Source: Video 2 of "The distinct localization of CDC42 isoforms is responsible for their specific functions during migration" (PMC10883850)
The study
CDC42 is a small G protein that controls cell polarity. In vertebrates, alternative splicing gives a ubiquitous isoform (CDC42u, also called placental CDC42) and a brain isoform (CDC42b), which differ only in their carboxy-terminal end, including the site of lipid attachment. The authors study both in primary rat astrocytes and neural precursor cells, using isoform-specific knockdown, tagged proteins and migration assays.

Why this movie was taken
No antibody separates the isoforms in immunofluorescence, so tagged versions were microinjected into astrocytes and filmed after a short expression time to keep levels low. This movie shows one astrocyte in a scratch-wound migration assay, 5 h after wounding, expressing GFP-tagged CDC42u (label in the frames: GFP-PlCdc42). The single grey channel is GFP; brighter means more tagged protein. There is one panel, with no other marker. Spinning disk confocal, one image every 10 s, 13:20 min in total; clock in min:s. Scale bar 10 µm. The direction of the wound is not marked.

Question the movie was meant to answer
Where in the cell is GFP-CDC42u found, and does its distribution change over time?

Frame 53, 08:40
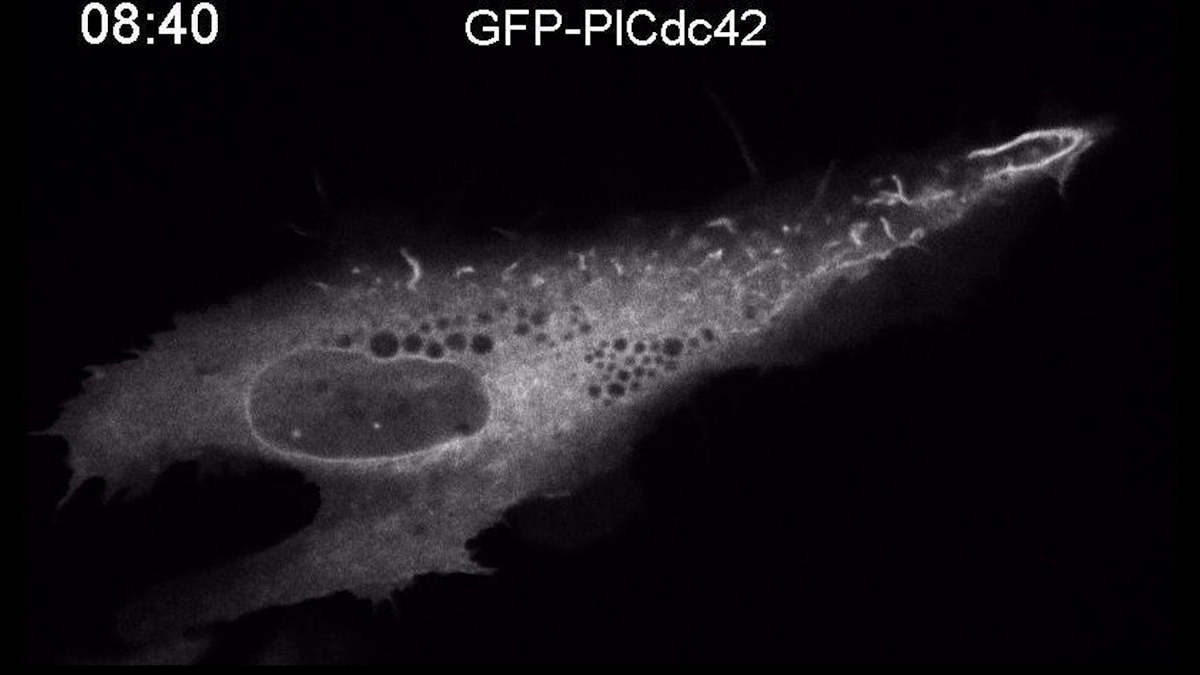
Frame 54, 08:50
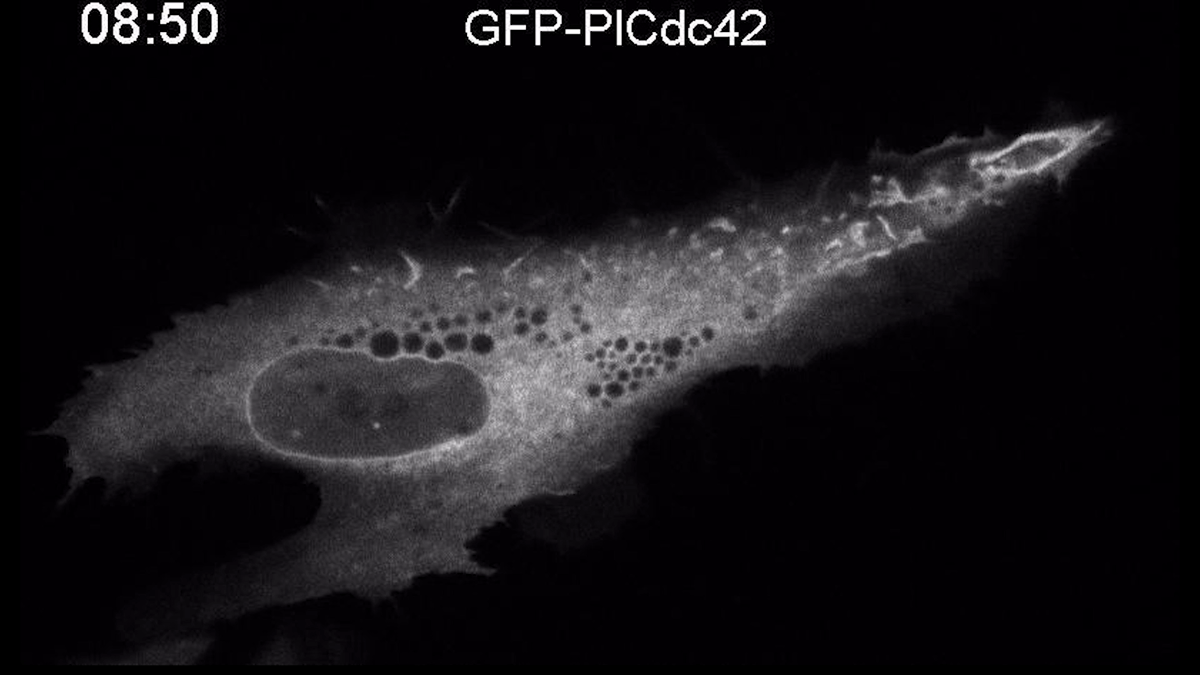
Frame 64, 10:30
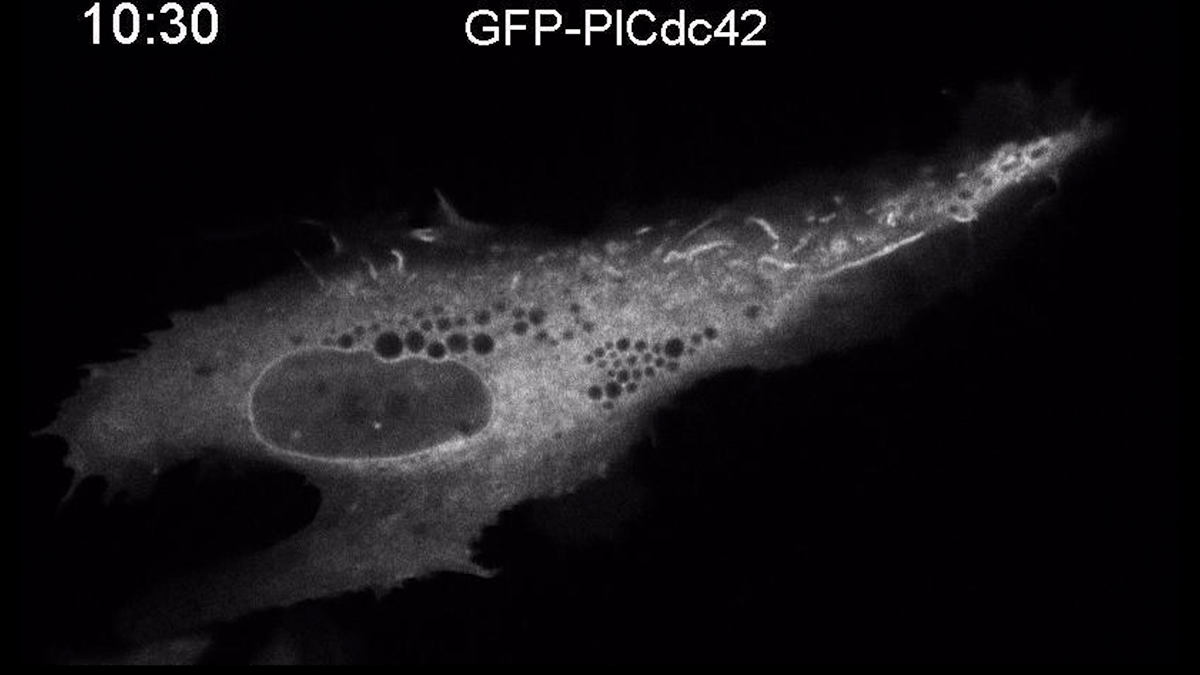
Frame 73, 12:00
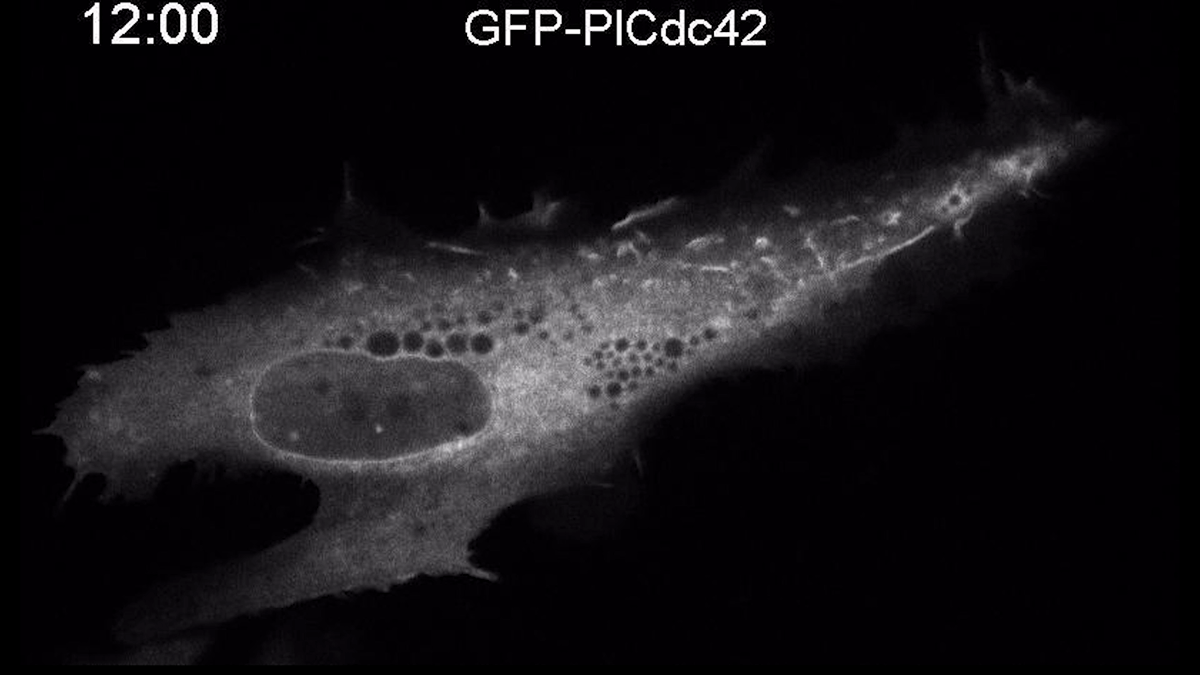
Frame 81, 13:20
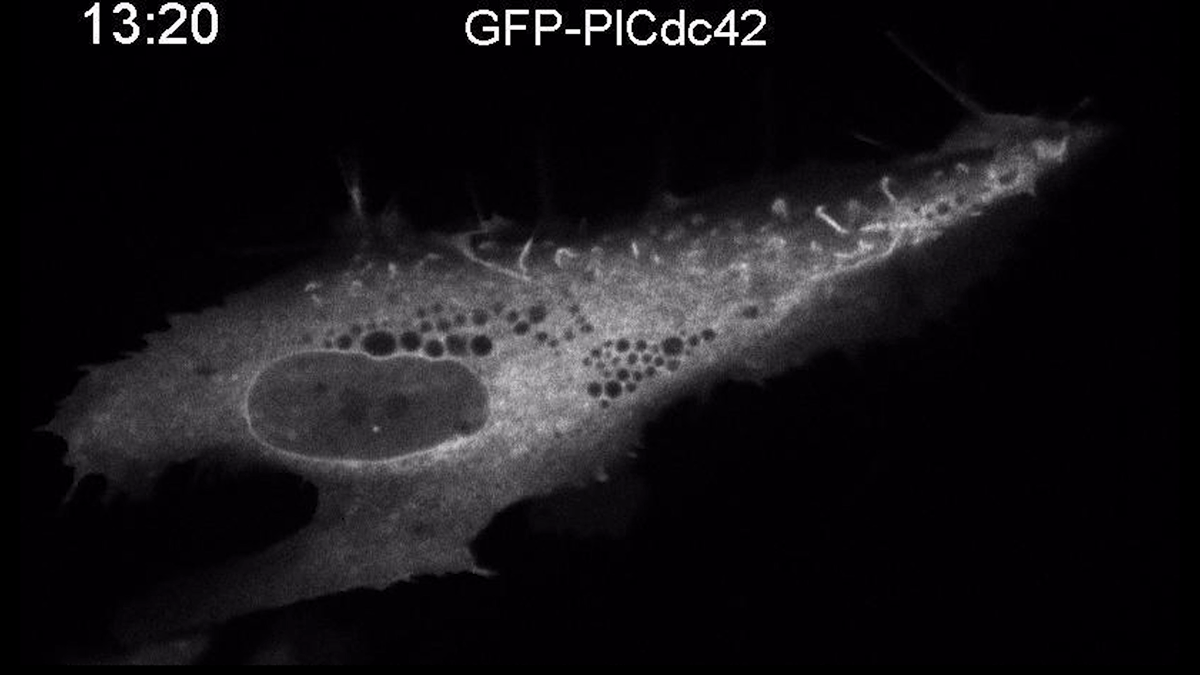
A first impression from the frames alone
Strong CDC42u collars appear around process lumens only late, after the hairpin fold breaks up. Seen: dark lumens lie in the process from the first frame with weak or variable rims. After the hairpin narrows and breaks up (09:00 to 09:30), a row of lumens with much brighter surrounds is present by 09:50. One probably keeps its collar to the end, about 3 min. Inference: the fold may have collapsed into macropinosomes carrying CDC42u, or folded membrane may now be packed around older lumens. This matters because membrane vesicles are the compartment expected to distinguish the isoforms, and a transient CDC42u-positive vesicle state would be easy to miss in fixed cells. Squeezed cytoplasm and a higher focal plane could imitate it, and lumens were already nearby at 07:30.

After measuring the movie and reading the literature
CDC42u-rich membrane fold closes into two pockets
In one crawling astrocyte, one membrane fold rich in the common form of CDC42 appears to close within about a minute into two small pockets with bright surroundings, but older pockets also have bright surroundings and the bright pocket that lasts longest did not come from the fold.

Migrating astrocytes drink fluid at their front through membrane folds that close into pinosomes. The source paper assigns this mainly to the brain isoform CDC42b and describes the ubiquitous CDC42u as mainly cytosolic, with some at the plasma membrane. The first reader proposed that CDC42u collars appear around lumens only after a hairpin fold breaks up.

What cannot be tested comes first. One channel in one plane, without dextran, a soluble protein or a membrane marker, cannot show fluid uptake, separation from the surface, or CDC42u on a vesicle membrane. Everything below is one event in one cell.

The break-up itself is seen. By frame 54 the bright limbs enclose a dim pocket of about 900 px, which shrinks to 303, 188, 110 and 91 px over frames 56-59. From frames 59-60 two lumens, A and B, stand in its place. A follows the pocket smoothly; B's origin is less direct.

The word 'only' fails. Rim brightness averages 139 in both frames 1-9 and 60-66, with local contrast 1.24 and 1.25, and contrast was higher in frames 28-45 than just after the break-up. The late rise appears mainly against the cell body, which dims. The collar that lasts to the end surrounds L2, which lay outside the fold before it closed, although its track is weak at frames 59-62. L2's ring also strengthened late.

Whether new lumens are brighter than old ones is supported weakly. Both exceed the measured old lumens in 3 of 6 comparable frames (63-65); A then ties or falls below L2 in frames 66-68. Matched medians in frames 63-66 are 125 and 111. The collars are also wider (7-12 px to half-decay) than a single sheet (about 3.3 px), so crumpled membrane and squeezed cytoplasm probably supply much of the light.

My best reading is one CDC42u-bearing fold closing into two macropinosome-like pockets (0.6), with recruitment to their membrane not shown (0.25).

Other movies do not settle it: Video 1 shows CDC42u in a flat cell with no fold seen on sampled frames, and Video 4 shows rimmed lumens with CDC42b.

The main text says CDC42u is rarely on macropinosomes, but in the review history the authors concede that it is sometimes on vesicles forming near the leading edge in movie 2, citing its minor role in macropinocytosis (dextran data). Ruffles producing several macropinosomes are established. Only the timed sequence of this single event is added, so I score it low.

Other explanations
1. Squeezed cytoplasm plus overlapping folded membrane makes the collars, with no vesicle recruitment. For: collar half-decay 7-12 px against about 3.3 px; old lumen L2 brightens too; the tip mask narrows from 7746 to 4868 px while its mean rises from 97 to 117, frames 44-62. Against: bright limbs run into the same place. About 0.6 as main source of brightness; compatible with closure.
2. Old lumens brought into view. True of L1 and L2. Unlikely for A (0.15): continuous pocket; the lumen at the fold tip (1066,138) is not seen after frame 57 and would have to jump about 29 px. Less well excluded for B (0.25).
3. Focus change only. For: jumps and body dimming. Against: the frames 63-65 same-frame difference, small and from few lumens. 0.2 as sole cause of brightening.
4. Display, saturation or splice artefact: no evidence. Below 0.05.
5. The fold stays an open cup or groove connected to the outside: cannot be excluded in one plane. 0.2.

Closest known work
Nearest, opened: PMC10883850, the source. Its review history reports CDC42u on vesicles forming near the leading edge in movie 2. Left as new: only the timed fold-to-lumen sequence of one event and the old/new lumen comparison.
PMC8355319 (opened, passages): ruffles collide or roll back into macropinosomes, and one ruffle area often gives several; same geometry, macrophages, PI3K-product probe.
PMC4179697 (opened, passages): review; Cdc42 activation seen in some cells during macropinocytosis, necessity not established; no isoforms in those passages.
PMC8236918 (opened, passages): CYRI-A transiently on nascent macropinosomes; different protein.
PMC9868626 (opened, keyword search without match): lipid forms of Cdc42; abstract only.
PMC8590015, PMC2576169, PMC9772827, PMC9663532 (not opened, abstracts only): Phafin2 and SNX5 on new macropinosomes; Cdc42 isoform work.
In 5 searches I found no other live account of CDC42u on macropinosomes by isoform.

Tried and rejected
1. Whole-tip collar brightness: no late-only step in rim or local contrast. 2. Automatic backward tracking of A jumped to other objects; replaced by enclosed-pocket segmentation. 3. 'The lasting collar comes from the fold': rejected, it is L2. 4. Pooled new/old comparison 144 v 111: set aside for matched frames 63-68, where the gap is smaller and inconsistent. 5. Perinuclear vacuoles: rim/local 1.09-1.20, 4 per sampled frame; not a clean negative, and a second measure gave peak/far 1.16 and peak/cytoplasm 1.38, similar to the early tip's 1.37. 6. Ring metric in Videos 1, 3, 4: texture, not used. 7. First nuclear box misplaced, discarded.

